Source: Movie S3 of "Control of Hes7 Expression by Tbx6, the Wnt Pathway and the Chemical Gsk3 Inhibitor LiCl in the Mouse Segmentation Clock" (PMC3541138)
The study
The authors study how the Hes7 gene is controlled in the presomitic mesoderm (PSM), the tissue of the mouse embryo tail from which somites form about every two hours. They use promoter reporters, mutant embryos and chemicals that act on the Wnt pathway.

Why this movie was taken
It is one of a set comparing untreated and chemically treated tails. The tail of an E10.5 transgenic embryo carrying a Hes7 promoter luciferase reporter was cut off up to the second somite and cultured with 1 µM luciferin and 40 mM LiCl, a Gsk3 inhibitor, with imaging begun immediately after transfer to the inhibitor. Single grayscale panel: brightness is bioluminescence, reporting Hes7 promoter activity. The printed clock runs from 00:00 to 10:00, read here as hours:minutes (unit not stated), so 61 frames are about 10 min apart. No scale bar; orientation of the tail is not labelled.

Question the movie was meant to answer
How does Hes7 promoter activity behave in space and time in a tail cultured with LiCl?

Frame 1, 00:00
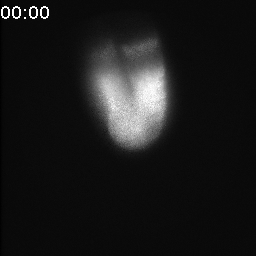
The mouse tail's two columns of presomitic mesoderm (PSM) flank the unlit midline, where the neural tube and notochord should lie, and merge in the tail bud, which I take to be the rounded end. Cells enter the PSM from the tail bud and are displaced anteriorly until they bud off as somites. From other work, Hes7 is a core clock gene: Fgf and Notch signalling drive it, and its short-lived protein represses its own promoter. The resulting cycles of about two hours are phase-shifted along the tissue, so expression sweeps from tail bud to anterior PSM. LiCl inhibits Gsk3, which should stabilise β-catenin and raise Wnt output; the test is whether Hes7 waves persist, change pace or lose their spatial limits.

The promoter reporter is already active through the tail bud and both columns, strongest partway up them and weaker at the tip. Signal drops sharply further anterior, then a faint band crosses one column, with only a diffuse counterpart opposite. That band is probably an earlier wave reaching the anterior PSM or newest somite, with the brighter domain being the next. Because imaging began on transfer to LiCl, this pattern mostly reflects the embryo's own clock; one frame cannot show oscillation.

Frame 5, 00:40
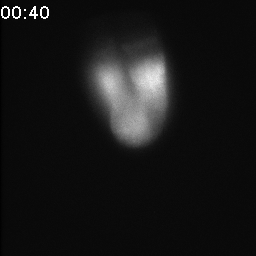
Cells of the posterior PSM are shutting the Hes7 promoter down while cells further anterior switch it on, so a wave of expression is moving up both columns. The active domain narrows and its front and peak shift anteriorly, most clearly in the column that had the faint band, while the tissue behind it dims. Over 40 minutes this is probably successive cells changing phase rather than migrating: Hes7 protein made behind the front represses its own promoter, and the reporter must turn over fast enough to show it.

The tail bud keeps a moderate signal and now stands apart from the dimmer tissue between it and the columns. It could be lagging in its decline or holding a basal level under Fgf and Wnt; there is no rise yet to mark a new cycle. The anterior band fades in place, supporting a spent earlier wave. Wave propagation therefore survives early LiCl exposure, though Gsk3 inhibition may not yet have altered transcription much.

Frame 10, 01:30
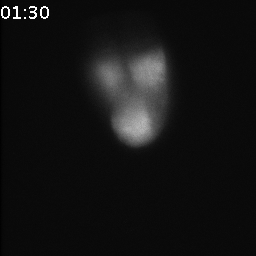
Tail bud cells are turning the Hes7 promoter up again while the wave ahead of them is spent, so a second cycle is probably starting. The tail bud holds nearly steady until about 01:00, then brightens to become the strongest domain. In both columns the anterior domains fade and their centres creep only slightly further forward, leaving a dim zone behind them. Opposite changes within one explant argue against a general loss of luciferin or viability.

The likely basis is a phase difference: Hes7 protein has decayed in the tail bud, freeing the promoter to respond to Fgf and Notch, while repression and weakening activation end expression anteriorly. Slowing and arrest of waves in the anterior PSM is known from untreated embryos. The moderate tail bud signal at 00:40 now looks more like a trough above zero than a lagging decline. LiCl-driven Wnt output could also contribute to the rise; a later fall and anterior spread would support a true cycle.

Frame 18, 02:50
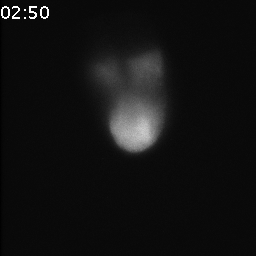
Tail bud cells carry the second Hes7 cycle to a high level while posterior PSM cells ahead of them begin to join it. The tail bud brightens until about 02:10 to 02:20, then levels off and dims only slightly. Meanwhile its active domain widens forward into the tissue left dim by the first wave, on both sides of the axis. This anterior spread supports a new wave, probably through cells escaping Hes7 repression in sequence, but the tail bud has not yet clearly switched off behind it.

The anterior domains fade almost in place, so the first wave has stalled and its cells have probably ended Hes7 transcription, with the remaining luciferase decaying. The rounded end extends slightly, consistent with continued axial growth.

The tail bud has been rising or high since about 01:00, nearly two hours, which hints at a prolonged active phase. Wnt output raised by LiCl could delay shutdown, but slower cycling after explantation or reporter lag could too.

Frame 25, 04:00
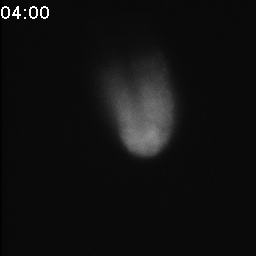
Tail bud cells are now turning the Hes7 promoter down while PSM cells on both sides take it up, so the rise was a real second cycle that is spreading as a wave. The tail bud dims steadily until about 03:50, then nearly levels off. Over the same period activity climbs both columns and fills the zone left dim by the first wave, with the unlit midline again parting them. This fits accumulated Hes7 protein repressing its promoter posteriorly while more anterior cells, later in phase, escape repression. The first wave's anterior domains have almost gone.

The new wave is broad and dimmer than the tail bud peak, and the tail bud remains slightly the brightest region. At 00:00 the columns already outshone it, so four hours have not quite restored the starting phase pattern. The clock is therefore probably running slower than its usual two hours. Culture itself may contribute. If LiCl does too, raised Wnt output is not the obvious route: in other work, Wnt3a or a lower LiCl dose activated the pathway yet left the period of Lfng, another clock gene, unchanged in most mouse explants (PMC2686089). Another target of lithium is possible.

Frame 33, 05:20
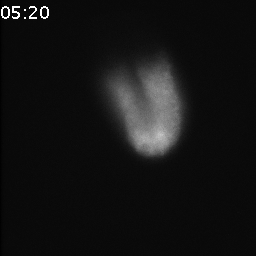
Tail bud cells are starting a third Hes7 cycle while the second wave still occupies both PSM columns. The wave climbs quickly to a fairly sharp anterior front by about 04:40 to 04:50, brightening the columns to a peak near 05:10, then creeps on only slowly. This is probably where waves slow as Fgf and Wnt input falls and cells mature. The unlit midline stays excluded, so the promoter has kept its tissue limits.

The tail bud reaches its trough near 04:10, rises faintly at first, then brightens to become the strongest region again, most intensely on one side near the base of the midline. Successive troughs, near 01:00 and 04:10, lie a little over three hours apart, strengthening the case for a slow clock.

Unlike the first wave, this one has so far left no dark gap behind it: posterior PSM stays active between wave and tail bud. Incomplete repression under LiCl could explain this, but so could cells drifting out of synchrony, slow luciferase turnover, or a shutdown that is simply yet to come.

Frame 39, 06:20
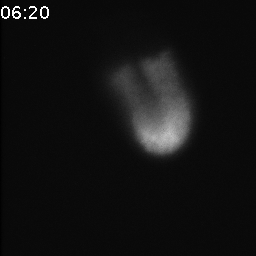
Tail bud cells have just passed the high point of the third Hes7 cycle, while cells along both PSM columns end the second one. The bright tail bud focus spreads until most of the rounded end is active and peaks near 05:50, with activity extending into the adjoining posterior PSM, further up one side. By 06:20 the tail bud has already dimmed slightly. Meanwhile the columns dim steadily, their middle parts having lost nearly half their signal since about 05:20, leaving weak anterior ends slightly brighter than the tissue behind them. Those ends probably mark the stalled second wave, with luciferase decaying after transcription stops.

The second wave now leaves a dim gap behind it, as the first did but later, with the posterior PSM still fairly active. Hes7 repression therefore probably still works under LiCl, with slow shutdown or reporter decay explaining the delay. Tail bud highs, near 02:20 and 05:50, lie about three and a half hours apart, again indicating a slow clock. The rounded end also broadens, perhaps through growth or a change in the tail's tilt.

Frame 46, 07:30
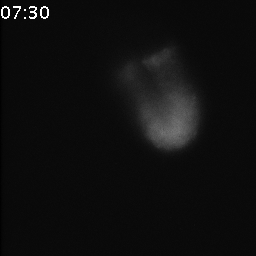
Tail bud cells are now turning the Hes7 promoter down, so the third rise was also a real cycle, with highs about three and a half hours apart. The tail bud dims slightly from about 06:00, then faster, losing nearly half its peak signal by now. Activity falls less in the posterior PSM beside it, leaving a broad, nearly even domain reaching further up one side. This is probably the third wave starting forward, with repression set in posteriorly before more anterior cells peak.

The second wave ends in place: the columns behind it darken, leaving a narrow oblique band at the anterior end of one column and a diffuse patch opposite. The band keeps the same distance from the tail tip from about 06:40 while it fades. It resembles the 00:00 band, so stalling and anterior shut-off probably persist under LiCl.

Unlike the second wave at 04:00, though, no region clearly brightens as the tail bud falls. The tail bud also peaked somewhat lower than in the second cycle, which could reflect prolonged LiCl, waning luciferin or poorer tissue health. Loss of synchrony is less likely there, because the fall is proportionally deeper than the previous one; a fourth tail bud rise would argue against simple run-down.

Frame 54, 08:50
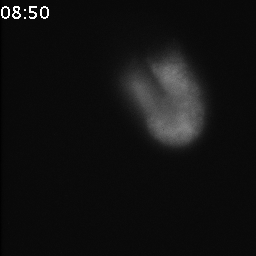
PSM cells carry the third Hes7 wave up both columns, and tail bud cells are already starting a fourth cycle behind it. From about 07:40 activity moves into the dark tissue, then brightens to a strong front in one column and a weaker one opposite, close behind where the second wave's band faded. The unlit midline still parts them. Successive cells are probably escaping Hes7 repression, then slowing near the anterior limit as before.

The tail bud dims until about 08:00, to a deeper trough than at 04:10, then brightens, again most strongly on one side. Its troughs lie near 01:00, 04:10 and 08:00, so the intervals are a little over three and nearly four hours. Near its anterior limit, the wave in the stronger column is about as bright as the second wave was there, so luciferin exhaustion or tissue decline is not dominating.

Waves therefore persist and stay confined after more than eight hours in LiCl. The untreated tail filmed for the same study has by this time settled to about three hours per cycle; this tail is slower and shows no sign of speeding up, which fits an added effect of LiCl on top of slowing by culture.

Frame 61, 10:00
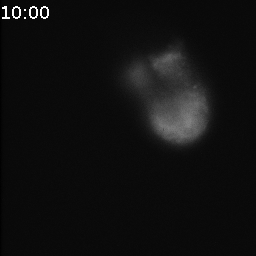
PSM cells finish the third Hes7 cycle at the anterior end, while tail bud cells have just passed the high phase of the fourth. The third wave contracts from behind: the middle of both columns darkens, clearly by 09:40, leaving a narrow oblique band in one column and a rounded patch opposite. The band's front advances only slightly, so posterior cells probably repress Hes7 first while the most anterior cells slow and mature towards somite formation.

The tail bud brightens modestly to a peak near 09:30, then dims by about a tenth, with activity reaching into the adjoining posterior PSM, further up one side. This repeats the arrangement near 06:20, a little over three and a half hours earlier.

Over ten hours in LiCl, then, the promoter keeps oscillating, with confined waves and tail bud highs about 3.6 hours apart. An untreated tail from the same study settles to about three hours, so culture explains much of the departure from two hours and LiCl probably the rest. Gsk3 inhibition slows this clock without abolishing Hes7 feedback, but not necessarily through Wnt: a later review of this effect notes that lithium may act through MAPK signalling instead (PMC4601006).

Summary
The Hes7 promoter runs a clock in the tail's PSM. From other work, Fgf and Notch activate Hes7, its short-lived protein represses its own promoter, and phase differences along the tissue make expression travel as waves from the tail bud forward.

At 00:00 a first wave filled both columns, with an older band at the anterior end. It moved forward by 00:40 and faded almost in place by 04:00. Tail bud cells switched up again near 01:00 and peaked near 02:20. Their second wave climbed both columns by 04:00, slowed near an anterior limit from about 04:50 and ended as a narrow band around 07:30. A third tail bud rise began near 04:10 and peaked near 05:50; its wave reached the columns by 08:50 and contracted to an anterior band by 10:00. A fourth rise began near 08:00 and peaked near 09:30. Successive cells probably escape repression in turn, then stop as they mature. The neural midline stayed unlit throughout.

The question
The movie answers the descriptive question clearly: in LiCl, Hes7 promoter activity keeps oscillating and travelling forward within the PSM. Tail bud activity is renewed at 01:30, 05:20 and 08:50; waves occupy the columns at 04:00, 05:20 and 08:50; anterior bands mark their ends at 07:30 and 10:00. Tail bud peaks are 3.5 and 3.7 hours apart, if the clock reads hours and minutes.

It only partly answers what LiCl does. In the untreated tail of the same set (Movie S1) one early interval is also about 3.7 hours, but peaks then settle to about three hours apart; a tail in 20 mM LiCl (Movie S2) gives roughly 3.3, then 2.5 hours. Much of the departure from two hours is therefore culture, and LiCl at 40 mM probably adds half an hour or so by keeping later cycles long. These are single tails with few cycles. The same dose can also do something else: another tail in 40 mM LiCl (Movie S4) stays high in the tail bud for hours without clear cycles. Raised Wnt output is an uncertain cause, since activating Wnt left the period of Lfng, another clock gene, unchanged in most mouse explants (PMC2686089), and lithium may act through MAPK instead (PMC4601006). Test: a more selective Gsk3 inhibitor, with and without MAPK block.

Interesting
1. The oscillating territory keeps its length: the second and third waves end at almost the same distance from the tail tip (07:30 and 10:00), whereas in the untreated tail the territory shortens over similar hours. Gsk3 inhibition may keep cells immature for longer, as stabilised β-catenin does in other work. The 00:00 band lay slightly further forward. Low confidence, with one tail each and possible tilt. Test: 3D imaging with Tbx6 and Mesp2 staining, with and without LiCl.

2. The tail bud is brighter on one side from about 02:30 onwards, including at 05:20 and 08:50, yet both sides rise and fall together to within about 10 minutes. So one side does not lead the cycle; thickness, tilt or stronger expression there are likelier. Moderate confidence. Test: imaging from both tail surfaces.

3. Tail bud peaks fall by more than a third from 02:20 to 09:30, while in the untreated tail they do not fall. The tail bud never goes dark, but each fall is proportionally deeper (about 38%, then 50%), and the third wave in the stronger column nearly matches the second near its anterior limit. This argues against lost synchrony or spent luciferin and for weaker tail bud output in LiCl, although a change of depth could mimic it. Moderate confidence in the pattern, low in the cause. Test: single-cell phase tracking and a constitutive luciferase control.

